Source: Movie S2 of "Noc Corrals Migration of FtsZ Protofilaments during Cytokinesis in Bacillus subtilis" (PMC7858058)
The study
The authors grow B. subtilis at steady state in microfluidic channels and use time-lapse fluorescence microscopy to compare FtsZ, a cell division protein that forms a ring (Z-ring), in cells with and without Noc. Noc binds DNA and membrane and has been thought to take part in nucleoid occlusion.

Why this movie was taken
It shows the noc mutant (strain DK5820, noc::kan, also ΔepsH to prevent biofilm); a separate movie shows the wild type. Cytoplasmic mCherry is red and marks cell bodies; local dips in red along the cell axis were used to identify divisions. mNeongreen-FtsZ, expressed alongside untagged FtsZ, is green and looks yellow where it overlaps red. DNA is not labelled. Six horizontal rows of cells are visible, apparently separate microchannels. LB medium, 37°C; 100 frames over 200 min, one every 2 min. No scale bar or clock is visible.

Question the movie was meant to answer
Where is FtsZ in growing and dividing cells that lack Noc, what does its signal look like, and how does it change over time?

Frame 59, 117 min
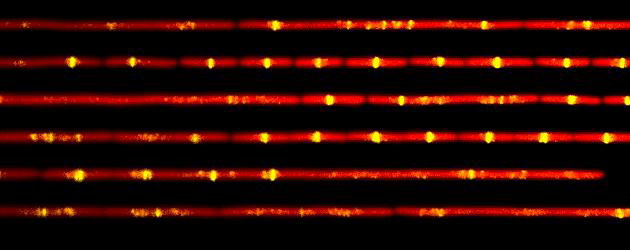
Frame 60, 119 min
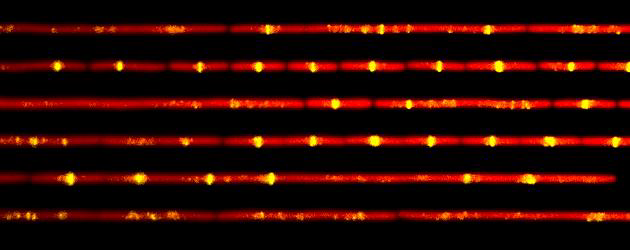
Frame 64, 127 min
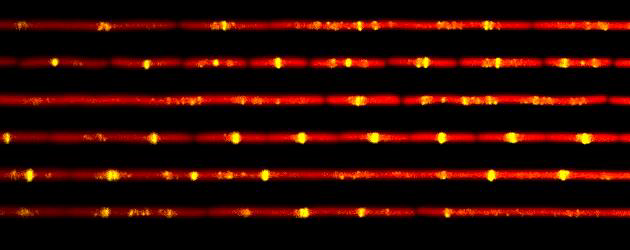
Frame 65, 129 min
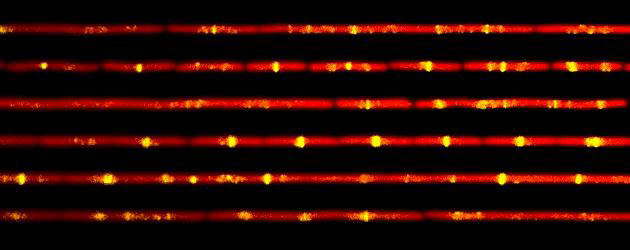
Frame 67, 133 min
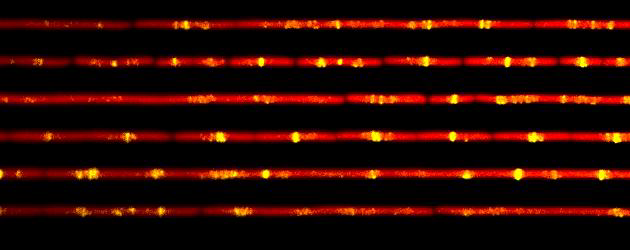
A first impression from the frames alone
A short cell with one central compact ring loses it and becomes an undivided filament for about 80 min. At 113-119 min this daughter is among the shortest cells in the channel and holds one compact central ring, the state the notes treat as successful. The ring loosens by about 129 min. Its two bounding dips can be followed to 200 min, and their spacing rises to nearly threefold with no new dip between them. FtsZ re-tightens for a time at about 154-170 min, then spreads into several bands. The adjacent cell divides with a deep dip at 166-174 min, so poor resolution in this channel is an unlikely explanation. By eye the filament also lengthens more slowly than the younger cell on its right. This argues against length alone causing FtsZ to spread: here ring loss came first, in a short cell, and length followed. Inference: the ring failed to recruit or hold septal machinery, or a chromosome problem or SOS-type block stopped it.

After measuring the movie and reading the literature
One bacterium loses its division ring, stays undivided
In one Bacillus subtilis cell lacking Noc, a tight FtsZ division ring came apart after about 36-40 minutes with no visible dividing wall, and the cell grew to three times its length without a visible division by the end of the movie; why is not known.

What could not be tested comes first: there is no membrane dye, DNA label or late-division marker in this movie, so a very faint septum cannot be fully excluded and the cause is unknown. The claim concerns one cell.

A Bacillus subtilis cell normally builds an FtsZ ring at its middle, makes a septum there, then dismantles the ring. In this noc-mutant movie one cell in the third channel did the first and last steps without a visible septum. The ring formed at about frame 48 as the mother was closing its own septum, stayed tight for some 15 frames, loosened at frames 63-66 and was gone by 68-69. FtsZ then settled at two sites; one became a second compact band for about 20 frames, also without a dip. The cell grew from 63 to 189 px between two junctions followed in every frame. The lost-ring site shows a narrow dip of 1-2%, against 26-29% at the cell's own boundary. Counting against this, a broad 12% dimming develops there late, with a 4.3% narrow dip at its edge.

The causal reading is weaker. Ring loss came at ordinary length (82-85 px; new dips in channel 3 appear in cells of 43-192 px), so excess length did not loosen this ring. But the cell was clipped from a mother with no clear boundary over some 290 px, and its slow growth predates ring loss (0.88/h early, 0.75/h overall; neighbour 1.14/h). FtsZ concentration fell only modestly, which argues against shortage. One wild-type filament in Movie S1 shows real shortage: FtsZ nearly vanishes as it grows from 65 to 168 px.

Is it a noc effect? Long dip-free stretches fill 0.36 and 0.65 of the two well-contrasted channels of Movie S2, against 0-0.22 in six wild-type channels, but only 0-0.01 in four channels of the noc strain with labelled ZapA. Noc loss alone is therefore a poor explanation. An automated ring census leans towards ring loss in noc (14 of 39 in the good channels, 18 of 159 in wild type) but was not verified track by track.

The source paper reports loose rings and FtsZ travelling to the next site, as part of division that succeeds, with near-normal division times. Ring age at loss is only about one SD short of its mean ring-to-septum time. Ring disassembly in undivided B. subtilis is known after depletion of late division proteins.

I judge this a probable single aborted division of a known kind, cause unknown.

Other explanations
1. Hidden or very late septum (about 20%). For: FtsZ left for two sites near the middles of would-be daughters; 12% broad dimming and a 4.3% narrow dip at its edge late on. Against: 1-2% at 0.40-0.50 when the same cell's boundary scores 26-29%; neighbour's septum at frames 83-87 is plain. Deciding test: membrane dye, not available.
2. SOS/YneA or chromosome damage (about 15% as root cause; may overlap with the best explanation). For: slow filament. Against: YneA overexpression is reported to leave FtsZ and late proteins in place. No marker here.
3. FtsZ shortage (under 5%). Concentration fell only modestly. The S1 channel-5 wild-type filament (1 cell) shows shortage: 65 to 168 px in 50 min, green per px from about 7-13 to about 0.3-2.
4. Mis-tracking or focus artefact (under 3%). Tracks continuous, boundaries deep.
5. Inherited filament state with ring loss a symptom: not excluded.

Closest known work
NEAREST: PMC7858058 (source, opened): same strain and movie; ring splitting and migration, but with division completed. Left as new: one cell in which the ring emptied with no visible septum and no division followed.
PMC5108771 (opened, passages): Z-rings disassemble in filaments after prolonged depletion of FtsW or FtsL/PBP2B and reform on re-induction. Same: ring loss in undivided B. subtilis. Differs: imposed depletion.
PMC8079713 (opened, passages): inhibitors stop most mature rings from constricting, few already constricting ones. Differs: drugs.
PMC3310732 (opened, passages): min noc double mutants are long with FtsZ at several sites. Differs: Min also absent.
PMC13396833 (opened, passages): YneA blocks septal wall synthesis, FtsZ stays. Differs: ring stays.
PMC7078482 (opened, passages): same method; minD rings persist instead.
PMC7921118 (abstract only): ADEP makes early rings disintegrate.

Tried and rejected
- Raw-red dip detection: FtsZ leaks into red (slope 0.35) and makes false dips between bands; corrected, but the correction makes false dips under bright rings.
- Ring-outcome census: rate not trusted; large negative depths are tracking errors, and dip contrast differs by channel (0.11-0.19 in channels 1, 4, 5, 6; 0.39 in 2, 3).
- Undivided intervals of 60 min or more: 13 in noc, 7 in wild type. Many may be missed shallow dips, so the count was not used as evidence for noc; only the growth rates were used.
- Movie S4 (noc, nucleoid label): septa cannot be called; nucleoids look regularly segregated on the kymograph, which does not favour general chromosome trouble.
- S6 and S7 have another pixel scale; gaps compared as fractions of the field. S7 has up to 0.13 of channel length in long gaps, not inspected.
- Bleaching: too slow, and a bright band reforms.

